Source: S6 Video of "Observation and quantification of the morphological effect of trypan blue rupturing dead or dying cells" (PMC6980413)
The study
The authors film immune cells while the viability dye trypan blue reaches them, and ask what the dye does to the appearance of dead or dying cells. Trypan blue is conventionally taken to be kept out of cells with intact membranes and to enter cells with compromised membranes, colouring them blue.

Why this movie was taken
It is the heat-killed sample, for comparison with cells left to die naturally. Jurkat cells (human T lymphocyte line) were held in boiling water for 10 min, then mixed 1:1 by volume with fresh Jurkat cells. The mixture was put in a counting chamber with one hole taped, and about 10 µL of 0.4% trypan blue was placed on the open hole to diffuse in slowly. Colour bright field, Cellometer AutoM10, 10X; no fluorescence. The left square is the field; the pink-red circle marks selected cells, enlarged in the oval at right. The printed clock runs from 00:00:00 to 00:09:58; playback is sped up to about 30 s. No scale bar.

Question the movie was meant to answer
Do the colour, size or shape of cells in this mixture change as trypan blue reaches them, and if so, when and in which cells?

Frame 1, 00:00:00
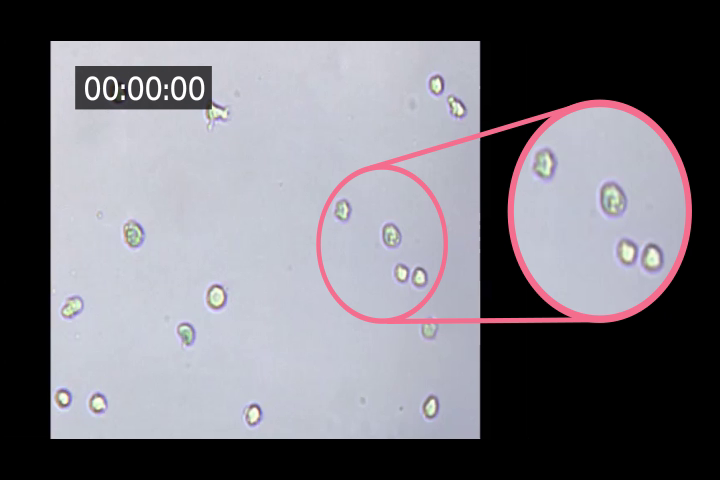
The sample mixes two kinds of Jurkat T cell, fresh and boiled. In a living cell, the lipid bilayer and its supporting cortex keep out trypan blue, a large, negatively charged dye. Boiling denatures and coagulates proteins and should leave the membrane leaky, so dye arriving from the open hole can enter and bind the exposed intracellular protein. Because heat acts on the whole cell at once and partly fixes it, boiled cells may lack the ordered structure and osmotic behaviour of cells that die naturally. The experiment asks whether dye merely stains such cells or also changes their size or shape.

For now, the cells appear not to have met an appreciable amount of dye: the medium is pale and no cell is darkly stained. They already differ, though. Some are compact and smooth-edged with bright, refractile centres, like the adjacent pair in the enlarged region. Others are duller and grainy, like their larger neighbour, or have angular outlines; one cell near the clock bears projections. The refractile cells are probably intact and many of the grainy or distorted ones probably boiled, but contrast alone cannot settle this, since fresh cultures also contain irregular and dying cells. Dye uptake will be the stronger test.

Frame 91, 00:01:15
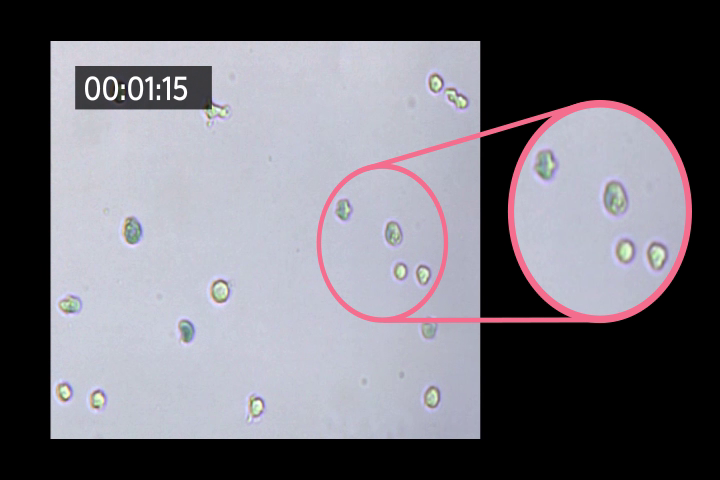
The leaky cells are taking up trypan blue, while the others still exclude it. The kidney-shaped cell and the large grainy cell far from the enlarged group darken from the first seconds. The angular cell and large grainy cell in the enlarged group follow more faintly, as do a lobed cell at the field edge and a pale cell just below the enlarged group. The medium tints only slightly, so these six cells are probably concentrating dye by binding it to exposed, denatured protein; in dead cells generally, trypan blue binds intracellular protein [PMC11352400]. They neither swell nor burst, which fits heat-coagulated contents, though the dye dose is still low.

The refractile cells stay bright, and some change shape. One near the lower edge puts out thin processes within about half a minute, one of the adjacent pair becomes more angular as the two separate, and the lobed cell of the upper pair lengthens. This is probably actin-driven activity in living T cells, although tumbling could contribute. The projection-bearing cell by the clock also remains unstained, so its distorted outline no longer suggests boiling.

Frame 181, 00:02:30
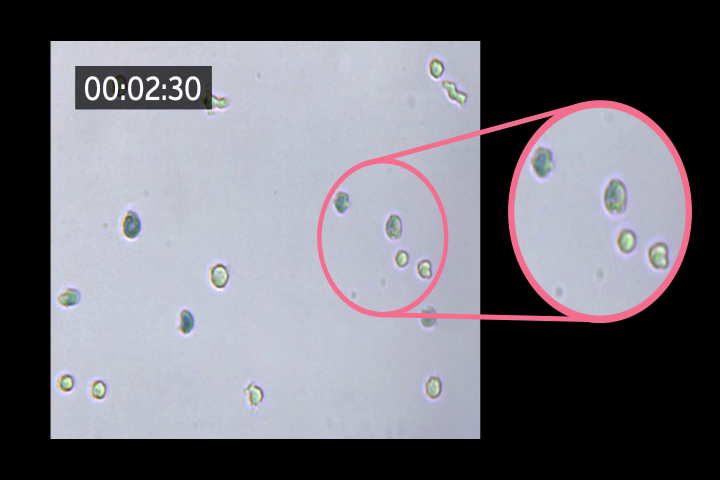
The boiled, leaky cells keep accumulating trypan blue without changing size. The large grainy cell far from the enlarged group and the kidney-shaped cell deepen steadily, and the angular cell follows. The large grainy cell in the enlarged group lags and stains patchily. The medium is still pale, so dye probably continues to bind coagulated protein inside these cells. Their unequal staining probably reflects differences in permeability or in available binding sites, since local dye supply alone would not easily explain it. None swells, bursts or loses its outline, which fits heat-fixed contents with little osmotic pressure left to drive expansion.

The refractile cells still exclude dye, so their membranes appear intact. Several keep remodelling: the lower cell's processes rearrange into projections on more than one side, the upper lobed cell stretches into a zigzag chain, and one of the adjacent pair becomes notched. Cortical actin activity probably drives this, though slow drift and rotation may exaggerate it.

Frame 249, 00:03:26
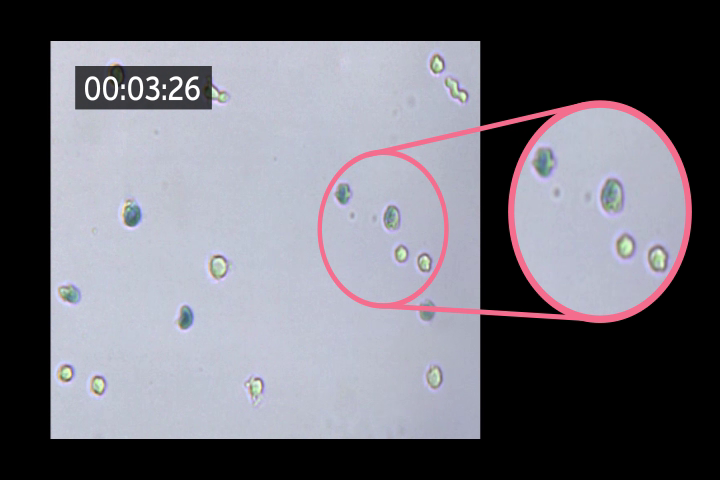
The leaky cells are still loading trypan blue, now more evenly across the group. The angular cell and the large grainy cell in the enlarged region each gain about a fifth more stain, as does the lobed cell at the field edge. The large grainy cell's interior stays mottled, probably because coagulated protein offers uneven binding sites. The kidney-shaped cell deepens only slightly and may be nearing a balance with the dye supplied so far. The far grainy cell shows little change in average darkness, but it turns a paler flank into view, so its uptake is hard to judge here. The kidney-shaped cell looks broader and less notched, probably because it rotated too. None of the stained cells clearly swells or bursts, so dye entry still resembles staining of a fixed body.

The refractile cells continue to exclude dye. The lower cell's projections gather mainly on one side, the zigzag cell becomes smoother and more beaded, and the notched cell's outline fluctuates. Cortical actin could drive this, but small particles moving past the cells reveal flow, so passive bending and turning deserve more weight than I gave them.

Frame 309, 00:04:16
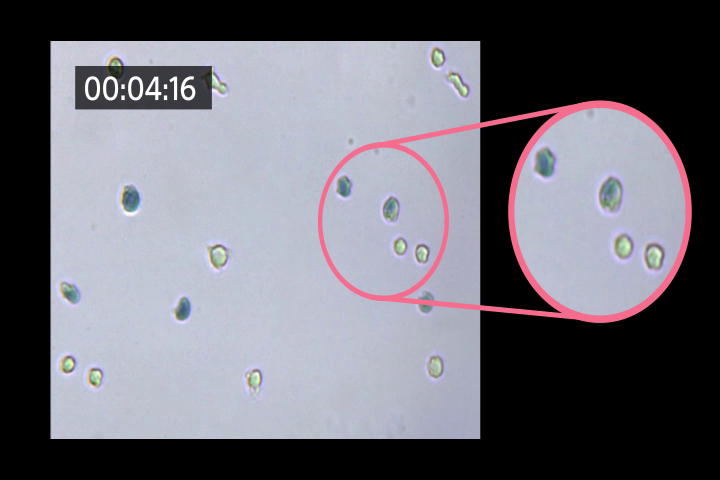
Most leaky cells are still loading trypan blue; only the kidney-shaped cell has levelled off. Over these 50 seconds the far grainy cell, the angular cell and the large grainy cell in the enlarged group each gain nearly a fifth more stain, and the lobed cell at the field edge somewhat less. Because the cells reach their limits at different times, they probably differ in permeability or in accessible binding sites. The large grainy cell stays mottled. The far grainy cell now looks smoother in outline, but it also drifts farther than most of its neighbours, so turning could explain this. No stained cell swells, bursts or sheds a stained bleb. Staining alone cannot show that boiling killed each of them.

The refractile cells still exclude dye. The zigzag cell straightens into a smoother, lobed rod, and the central round cell shows small pointed corners; cortical remodelling or passive turning could produce either.

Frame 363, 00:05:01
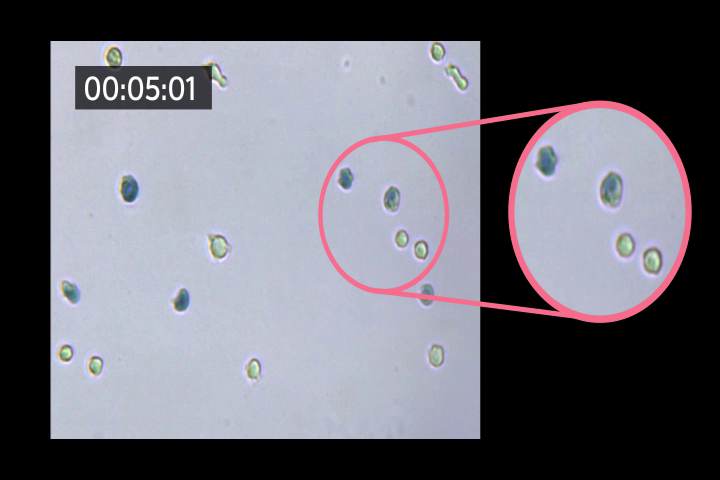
The leaky cells are now loading trypan blue at different rates. The large grainy cell in the enlarged group gains about a tenth more stain in these 45 seconds yet stays patchy, as expected if dye is still reaching binding sites in unevenly coagulated protein. The far grainy, angular and lobed cells gain less, and the kidney-shaped cell holds steady, probably because its accessible sites are nearly filled. The angular cell shows more pointed corners without obvious enlargement. A stiff, heat-fixed body turning in the flow would probably look like this, since most cells drift the same way. No stained cell swells, bursts or releases a stained bleb.

The refractile cells still exclude dye, so five minutes of exposure has not detectably breached their membranes. The lower cell's trailing processes dwindle to a small nub, and the notched cell of the adjacent pair becomes a smooth oval, while the central cell's upper corner sharpens into a projection. Retraction and extension of the actin cortex could produce these opposite changes, but rotation could hide or expose the same features.

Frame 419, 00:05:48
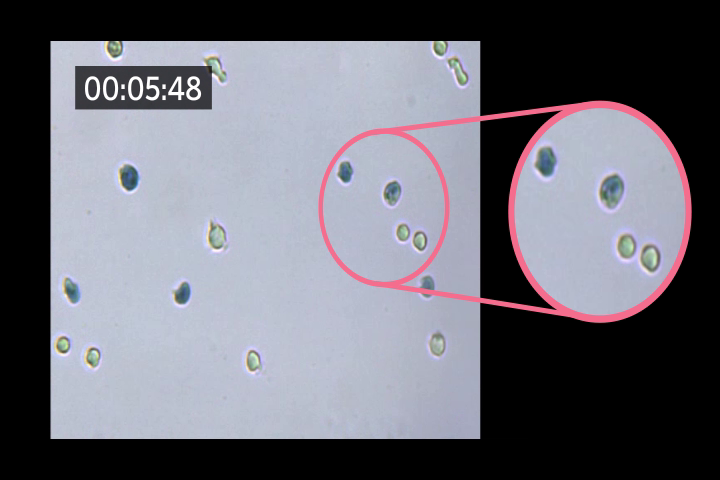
The slower leaky cells keep loading trypan blue while the earliest stainer holds steady. The large grainy cell in the enlarged group gains nearly a tenth more stain over these 47 seconds and the angular cell somewhat less; the far and lobed cells barely change, and the kidney-shaped cell does not. The medium itself keeps tinting slowly, so dye supply is still rising, and the steady cell has probably run short of accessible binding sites rather than of dye. The large grainy cell is still mottled and tilts without enlarging. No stained cell swells, bursts or sheds a stained bleb, so the dye still colours the bodies without visibly reshaping them.

The refractile cells still exclude dye, including the central cell, whose outline changes most. Its upper projection gradually lengthens into a spike and its body narrows, while the knob on its opposite flank shifts downward. Both protrusions move clockwise around the body, so rotation probably explains part of this; the lengthening could be actin-driven extension or a projection turning into profile. The lower cell becomes a smoother oval, but its remaining nub is still there and moves from its lower end toward one side, so turning explains at least part of the change.

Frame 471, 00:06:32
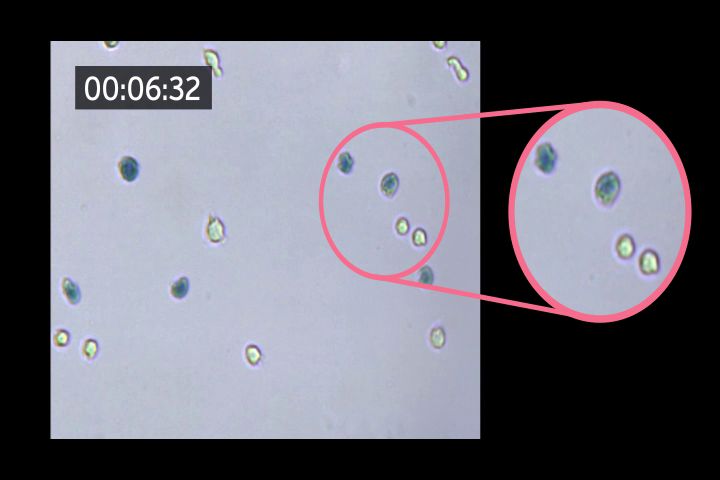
The leaky cells hold their outlines while the slower ones keep loading trypan blue. The large grainy cell in the enlarged group gains about a tenth more stain but keeps its mottling, which fits dye bound unevenly to coagulated protein. The lobed cell at the field edge and the far cell also seem to darken, though a focus change midway makes their gain less certain; the kidney-shaped and angular cells change little. The kidney-shaped cell loses its notch and looks more oval without enlarging; a rigid body turning in the flow would do this, and most cells are still drifting together. The lobed stained cell barely moves while its neighbours drift past, so it is probably stuck to the chamber surface. No stained cell swells, bursts or blebs.

The refractile cells still exclude dye. They all look brighter at once, which probably reflects focus rather than physiology. The central cell keeps its spike, while the knob on its opposite flank becomes less distinct. One of the adjacent pair regains a notch late in the interval. That reversibility fits cortical remodelling, but also a lopsided cell turning back and forth.

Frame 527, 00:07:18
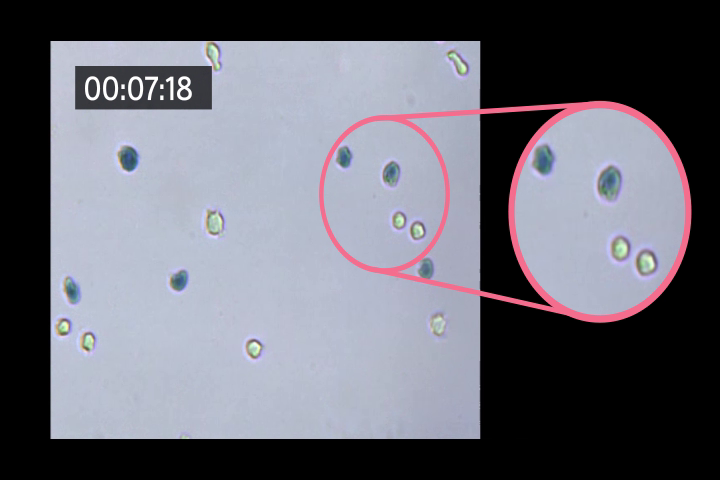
The slowest leaky cell continues to load trypan blue. The large grainy cell in the enlarged group gains about a tenth more stain and looks more even and more angular, without enlarging; dye is probably still reaching sites in its coagulated protein, while turning could account for the outline. The lobed cell at the field edge gains a little, and the far, angular and kidney-shaped cells hardly change, as expected if their accessible sites are nearly filled. No stained cell swells, bursts or blebs, and the lobed one still holds its place while its neighbours drift, which supports adhesion.

The refractile cells still exclude dye, so their membranes remain effective barriers after seven minutes. The central cell's spike gradually shortens until its upper end is squarer, with two small corners. The notched member of the adjacent pair fills out again. The paler unstained cell below the enlarged group shows a fuzzy, bright fringe at its upper end for about half a minute, then becomes more irregular, with a tapering lower end. Cortical actin remodelling could produce these changes, but rotation remains a plausible contributor. Neither process needs dye entry.

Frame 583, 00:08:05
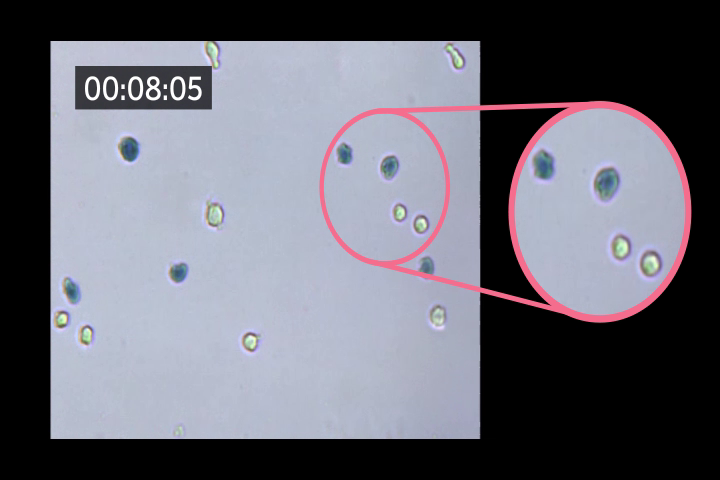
The two slowest leaky cells are still loading trypan blue: the large grainy cell in the enlarged group and the lobed cell at the field edge each gain a little under a tenth over these 47 seconds, while the far, angular and kidney-shaped cells stay level. The large grainy cell goes from angular to a broader, smoother oval, and the kidney-shaped cell regains a shallow notch. Reversible outlines like these suit rigid, heat-coagulated bodies turning in the flow better than progressive swelling, and none bursts or blebs. The stained cell below the enlarged group, pale at first, barely moves while most cells drift past, so it too is probably stuck to the chamber surface. The unstained elongated cell near the clock also hardly moves, so sticking is not confined to dye-positive cells.

The refractile cells still exclude dye after eight minutes. The central cell's upper corner gradually draws out into a thin spike again. The paler cell below the enlarged group becomes more compact, with a bright fringe or nub now at its lower end, as an unevenly shaped cell tumbling end over end might show. Cortical actin or rotation could explain either change, while continued dye exclusion argues against membrane failure.

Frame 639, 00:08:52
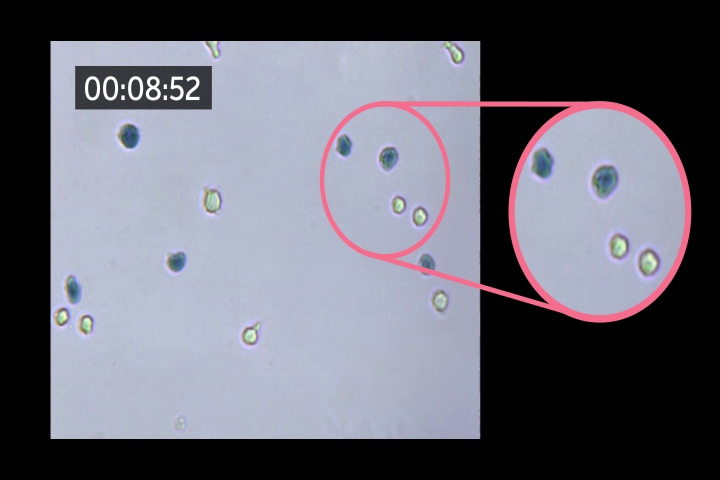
The large grainy cell in the enlarged group is still loading trypan blue, gaining nearly a tenth over these 47 seconds. It stays mottled and changes outline without enlarging. The other leaky cells are close to steady. The lobed cell at the field edge swings more upright while barely travelling, as a stiff body held at one point would. An unstained cell beside it also nearly stops, while its own neighbour drifts on. No stained cell swells, bursts or blebs.

The refractile cells still exclude dye, and the lower one changes most. The nub on its flank becomes a thin, sharp process within about 25 seconds and then persists as the cell drifts. The same nub had been moving steadily round the body from its lower end since about five minutes and keeps moving the same way, so rotation has probably brought an existing process into profile; actin-driven extension could add to it. Dye exclusion makes loss of membrane integrity an unlikely cause. The central cell's thin spike shortens late, leaving a squarer end again.

The elongated cell near the clock now moves with the drift, so my earlier inference that it was stuck is weakened; any attachment was loose or temporary.

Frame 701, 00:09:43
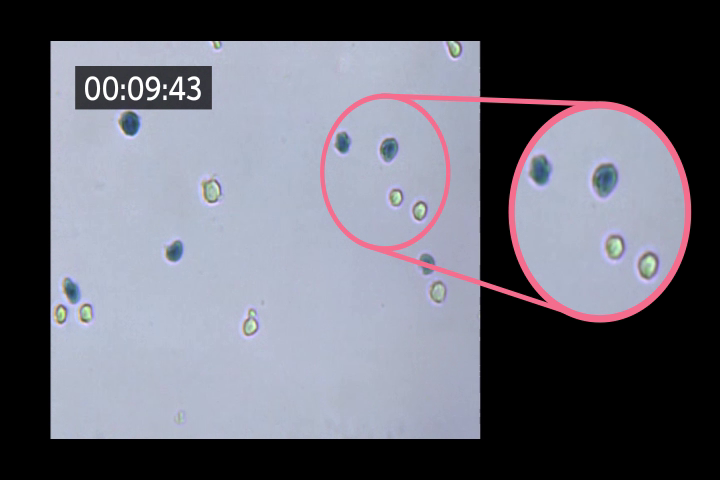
The large grainy cell in the enlarged group still gains a little trypan blue, and the other leaky cells are steady or nearly so. The kidney-shaped cell becomes a slimmer, tilted oval without enlarging, as a rigid, coagulated body would when turning. The lobed cell at the field edge and the stained cell below the enlarged group still hardly travel while most neighbours drift past, supporting adhesion.

The refractile cells still exclude dye. The lower cell's process continues round toward its upper end and takes the form of a rounded bead on a narrow neck. Continued turning could do this; so could partial retraction or a small bleb. The central cell stays mostly square-ended.

Over nearly ten minutes, trypan blue has changed the colour of the leaky cells, but on different schedules: the kidney-shaped cell finished within about four minutes, whereas the large grainy cell gained about half its stain after that. None visibly swelled or burst. Heat fixation probably explains that stability, so it need not hold for cells that die naturally. The unstained cells have mainly changed outline, with no sign that dye caused it.

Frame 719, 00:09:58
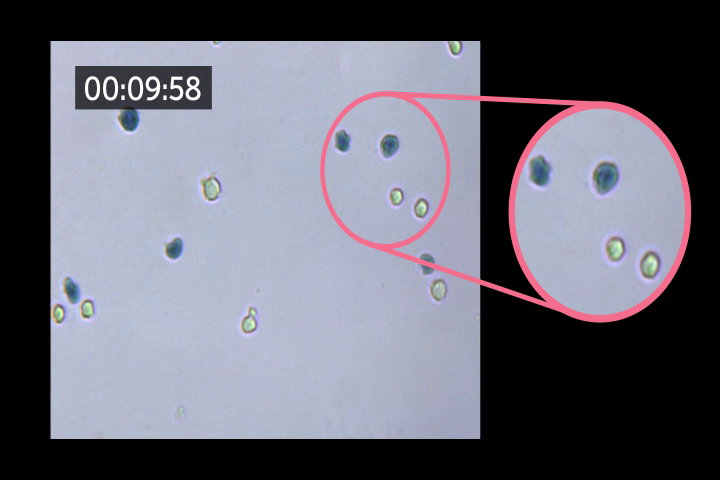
The system does not visibly change state in these last 15 seconds. The leaky cells hold their trypan blue without measurable further darkening, but for the slowest, the large grainy cell in the enlarged group, so short a span cannot show that uptake has ended. The kidney-shaped cell's notch becomes clearer again, and the angular cell and its large grainy neighbour shift slightly in outline without enlarging, as rigid bodies turning in the drift would. None bursts or blebs. The lobed stained cell at the field edge and the stained cell below the enlarged group still stay put, which fits adhesion.

The refractile cells exclude dye to the end. The lower one keeps its small bead, and the central one remains square-ended with a faint tip.

In this mixture, dye uptake therefore changes the colour of already leaky cells, but not visibly their size. Without a label for the boiled cells, their identity remains inferred from staining, since some fresh cells could also have been dead.

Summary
A cell's intact membrane keeps trypan blue out. Boiling should breach it and coagulate cell protein, so dye can enter and bind a largely fixed body. At 00:00:00 the Jurkat cells differ in texture and refractility, but none is darkly stained. By 00:01:15 six of the 17 cells visible initially are darkening, led by the kidney-shaped cell and the far grainy cell. They then finish at different times. The kidney-shaped cell is nearly level by about 00:03:26 to 00:04:16, the angular cell by about 00:07:18 and the far cell by about 00:08:05, while the enlarged grainy cell is still gaining late in the film. The medium tints slowly but steadily throughout and stays pale, so dye supply keeps rising and intracellular binding probably concentrates it. Stained cells turn and change outline without visibly swelling or bursting. The other cells followed exclude dye while in view, some through 00:09:58. Several change outline, in part by rotation.

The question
Colour changes, but only in leaky cells, which are probably mostly the boiled ones. They darken gradually from the first minute; compare 00:00:00, 00:04:16 and 00:09:58. By 00:04:16 the kidney-shaped cell has gained nearly all its stain, but the enlarged grainy cell only about half. The five stained cells that can be outlined keep their projected area to within about 15%, and none visibly bursts or releases a stained bleb. In the authors' companion film of naturally dying Jurkat cells, by contrast, several cells enlarge about 1.4- to 2.3-fold as they stain. Outlines vary here mostly as rotating bodies would. Unstained cells also change outline without taking up dye.

The movie answers clearly for colour and for the absence of gross swelling in these cells. It answers only partly for shape and for which cells were boiled, because rotation confounds outline, no label marks origin, and local dye concentration is unknown.

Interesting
1. Leaky cells load dye unequally: the far grainy cell is dark by 00:03:26, while the enlarged grainy cell is still mottled and keeps filling for six more minutes. Boiling may leave different membrane permeability or binding sites. The difference is clear, its cause uncertain. In other work heat-shocked Jurkat cells took up about twice as much trypan blue as formaldehyde-killed ones, so the manner of death matters [PMC8769294]. Boiling labelled cells, then tracking both trypan blue and a fluorescent protein stain at a known, uniform dye dose, could separate entry from binding.

2. The unstained lower cell's process appears to travel nearly half a turn round its body between 00:05:01 and 00:09:43, ending as a bead, so it is probably an existing process carried by rotation. The central cell's spike and opposite knob shift clockwise together from about 00:04:16, and its spike lengthens and shortens. Some living remodelling remains possible: the lower cell put out processes within the first half-minute, and the central spike lengthens between 00:04:16 and 00:04:41 with little visible turning. Actin imaging in three dimensions, with and without an actin inhibitor and without dye, would test this.

3. The stained lobed cell stops travelling after about 00:03:26, and the stained cell below the enlarged group nearly stops by 00:08:05, while neighbours drift on. An unstained cell beside the lobed one also nearly stops after about 00:08:05, so arrest is not confined to leaky cells. Denatured surface protein may stick to the chamber. Arrest is clear; the mechanism is a guess. Labelled boiled and fresh cells on coated and uncoated chambers, with and without dye, would test it.

